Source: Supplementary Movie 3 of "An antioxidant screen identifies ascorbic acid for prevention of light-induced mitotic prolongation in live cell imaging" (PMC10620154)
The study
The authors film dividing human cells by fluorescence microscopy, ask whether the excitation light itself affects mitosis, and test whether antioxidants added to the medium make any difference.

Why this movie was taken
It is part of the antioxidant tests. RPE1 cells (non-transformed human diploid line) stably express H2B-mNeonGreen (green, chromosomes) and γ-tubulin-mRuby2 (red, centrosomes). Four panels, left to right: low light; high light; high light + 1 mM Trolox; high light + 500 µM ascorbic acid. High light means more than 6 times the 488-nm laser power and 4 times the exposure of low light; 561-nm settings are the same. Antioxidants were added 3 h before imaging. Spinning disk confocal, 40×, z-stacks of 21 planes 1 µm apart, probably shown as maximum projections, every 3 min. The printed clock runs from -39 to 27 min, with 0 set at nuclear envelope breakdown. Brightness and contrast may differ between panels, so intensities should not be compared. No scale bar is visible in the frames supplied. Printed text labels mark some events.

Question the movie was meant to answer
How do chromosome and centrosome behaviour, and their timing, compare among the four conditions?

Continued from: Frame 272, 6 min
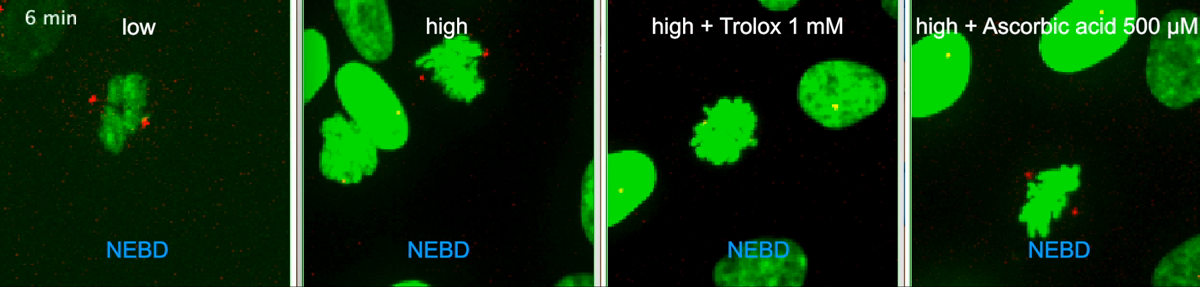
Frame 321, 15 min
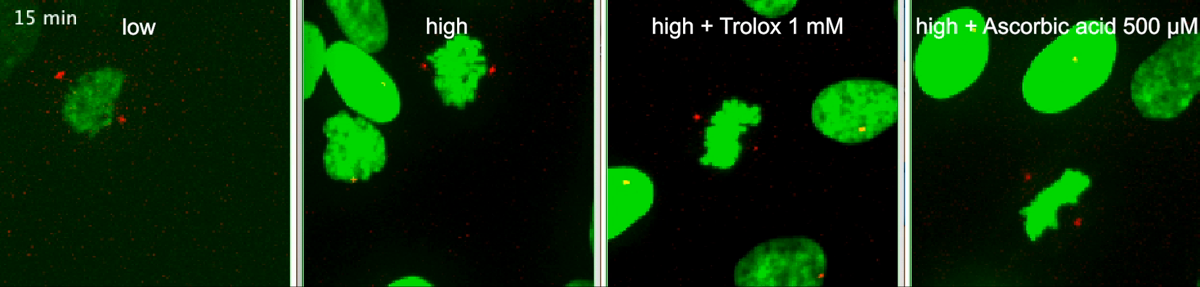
The clocked cells are moving from prometaphase towards metaphase, as bipolar attachments gather the chromosomes at the spindle equator. In ascorbic acid, the band has narrowed into a slightly bent plate, with γ-tubulin foci standing clear on both sides. The Trolox mass also narrows into a plate, at 12 and then 15 min, as both poles emerge from its chromatin. This supports the tilted-plate suggestion, though congression probably contributed too. The high-light spindle has turned at almost constant pole spacing, and its chromosomes lie across the axis but remain broad and ragged, so alignment looks less complete there.

The low-light cell forms a narrow bar by 12 min, then broadens at 15 min while its poles move further apart. Wider poles fit early anaphase better than simple spindle tilt, but a plate turning relative to the poles is possible and no gap between sisters is resolved. The other three show no sister separation, so their checkpoints are probably still unsatisfied or only just satisfied. All four panels are at the same 15 min step here, so the order is real for these cells, but single cells cannot rank treatments.

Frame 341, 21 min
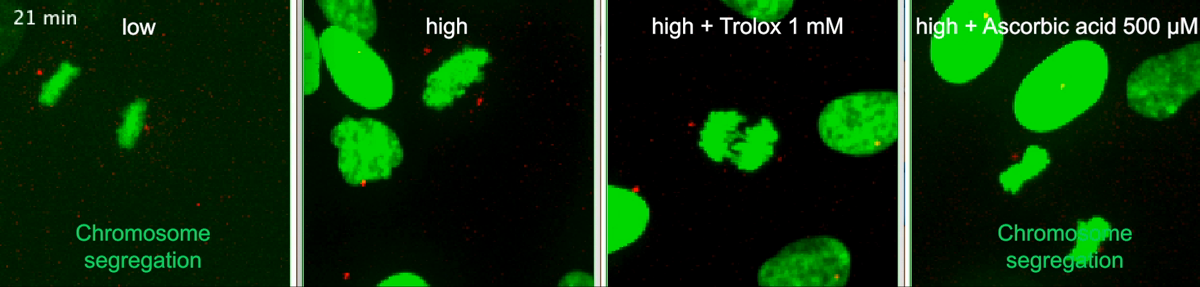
Sister chromatids have separated in three of the four clocked cells, presumably because satisfied checkpoints released APC/C to destroy securin and let separase cut cohesin. In low light and ascorbic acid, sisters are two separate bars by 18 min, where the authors label segregation; this supports my tentative reading of early anaphase in low light at 15 min. They then move further apart. In both cells the γ-tubulin foci spread by about half by 18 min and, in ascorbic acid, clearly again by 21 min, so spindle elongation (anaphase B) contributes, probably through midzone sliding and cortical dynein.

The Trolox plate splits only at 21 min, with chromatin strands still spanning the gap. These are probably trailing arms, though a lagging chromosome is possible. The authors have not yet labelled segregation there.

The high-light cell has tightened its ragged chromosomes into a plate between two poles, resembling metaphase, without sister separation. All four panels are at the same step, so this order is real for these cells. It fits light delaying anaphase and antioxidants helping, but one cell per condition cannot establish it.

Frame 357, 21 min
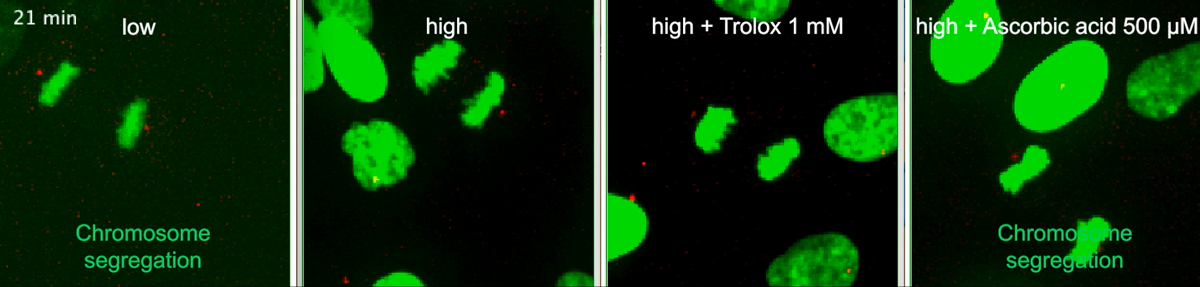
The high-light cell has now passed the spindle checkpoint: its metaphase plate has become two well-separated, roughly parallel bars with short arms trailing toward each other. Light therefore did not permanently block anaphase in this cell. Separase has presumably cut cohesin, and one γ-tubulin focus has moved outward with its sister set, so spindle elongation probably adds to kinetochore pulling; the opposite pole is too faint to confirm it.

In the Trolox cell, the distance between sister masses has roughly doubled and the connecting strands have gone. This supports ordinary trailing arms over a persistent bridge or lagging chromosome.

The low-light and ascorbic acid images repeat, so their stillness is not paused anaphase. The high-light and Trolox panels have already stepped to their 24 min images, ahead of the clock. The high-light cell is therefore last to split, one 3-min step behind Trolox, a difference that ordinary variation between single cells could explain.

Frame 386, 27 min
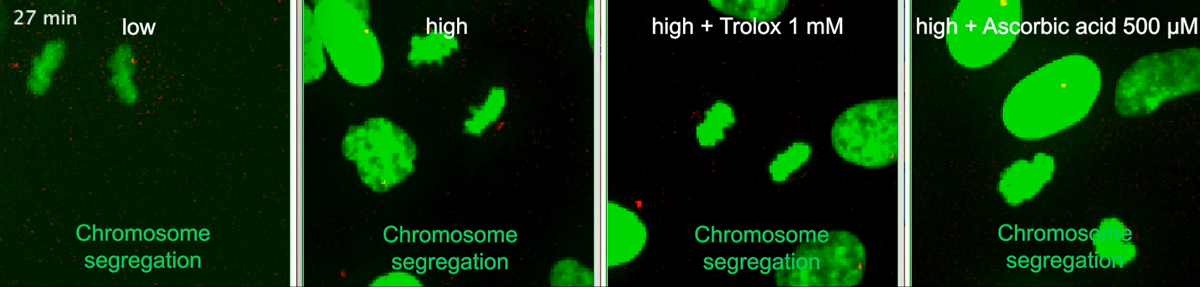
The clocked cells are finishing chromosome separation and moving towards mitotic exit. The high-light sisters move about a third further apart while their axis turns, and the Trolox sisters by roughly 15%, as expected for spindle elongation. In low light, the sister bars stop separating and their axis swings; their slightly closer projected spacing may reflect reorientation or tilt.

In ascorbic acid, the sisters part further by 27 min and their chromatin becomes broader and rounder. The upper mass has a notch near where its γ-tubulin focus lay, suggesting chromatin curving around the pole, and small dark gaps now appear. This fits telophase, as falling CDK1 activity lets chromosomes loosen and envelopes reform, though a disc turning face-on could look similar. The focus fades too, perhaps through pericentriolar shedding or loss from focus.

The authors label segregation at 24 min in high light and Trolox, against 18 min in low light and ascorbic acid. The Trolox sisters had visibly split by 21 min, however, so the label marks cleanly parted sisters rather than anaphase onset, and Trolox falls between the two groups. All four cells therefore segregate; these examples suggest a modest delay under high light that is shorter with Trolox, but cannot establish a treatment effect.

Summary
Dividing RPE1 cells separate their duplicated centrosomes, condense their chromosomes and build a bipolar spindle; sisters part once the checkpoint is satisfied. γ-tubulin and H2B show this sequence in all four clocked cells. The centrosomes began as close or unresolved pairs and were labelled separated at -30 min in low light and ascorbic acid, and at -18 min in high light and Trolox. In every cell the projected spacing later shrank before breakdown, most in ascorbic acid and high light, then grew again within 3 to 6 min after it. Condensation became clear from about -9 min in the brighter nuclei. After breakdown at 0 min, chromosome rings closed and plates formed, at about 9 to 12 min in ascorbic acid and low light, 15 min in Trolox and 21 min in high light. Sisters were apart by 18 min in low light and ascorbic acid, 21 min in Trolox and 24 min in high light. By 27 min the ascorbic acid sisters were broadening, perhaps in telophase. No clocked cell arrested.

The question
The movie answers partly. All four conditions follow the same order, but timing differs. In low light and ascorbic acid, labelled separation preceded breakdown by 30 min and segregation followed at 18 min; in high light and Trolox the labels give 18 and 24 min. By the chromosomes themselves, Trolox split at 21 min, one step before its label, so it lies between. The -27 and -18 min frames show the centrosome difference; 15 to 24 min show the segregation difference. Panels sometimes run one step ahead of the printed clock, but each has one image per 3 min, so the comparison holds. In these cells high light goes with later centrosome separation relative to breakdown, slower alignment and later anaphase; ascorbic acid matches low light, and Trolox does so at most partly. The authors' other examples agree: labelled segregation at 18 min in low and 30 min in high light (Supplementary Movie 1), and at 18 min in 3-min imaging, 27 min in 30-s imaging and 18 min in 30-s imaging with ascorbic acid (Supplementary Movie 4). These are chosen single cells, so rescue is suggested, not established.

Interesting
1. Separated centrosomes came close again before breakdown: the ascorbic acid and high-light pairs lay close together over the nucleus by -6 min, then flanked the chromosomes by 3 to 6 min. In other cells separation is reversible and centrosomes can be pushed beneath the middle of the nucleus (PMC7262599); poles on one side at breakdown give chromosome rings (PMC5832872), as seen here. Poles stacked along a short, vertical nuclear axis (PMC10791920) would look the same. Sure of the shrinking, unsure of its geometry; depth is lost in projection. Measure three-dimensional distances in the z-stacks, with partial Eg5 or dynein inhibition.

2. At 6 min the high-light chromosomes still looped around one pole, and they stayed ragged to 18 min; once a plate formed at 21 min, sisters parted within one step. The delay in this cell therefore lies mainly in alignment, perhaps with prolonged checkpoint signalling. Sure of the shape, unsure of the link to light. Score polar chromosomes and Mad2 at kinetochores in many cells, at both light doses and with ascorbic acid.

3. An unclocked high-light cell, already mitotic at -39 min, had a near-plate at -33 min but split only between -18 and -15 min. Oxidation might delay checkpoint silencing after alignment, unlike the clocked cell. Weak evidence, since spindle tilt hides alignment. Track cyclin B1 loss, with and without Mps1 inhibition.

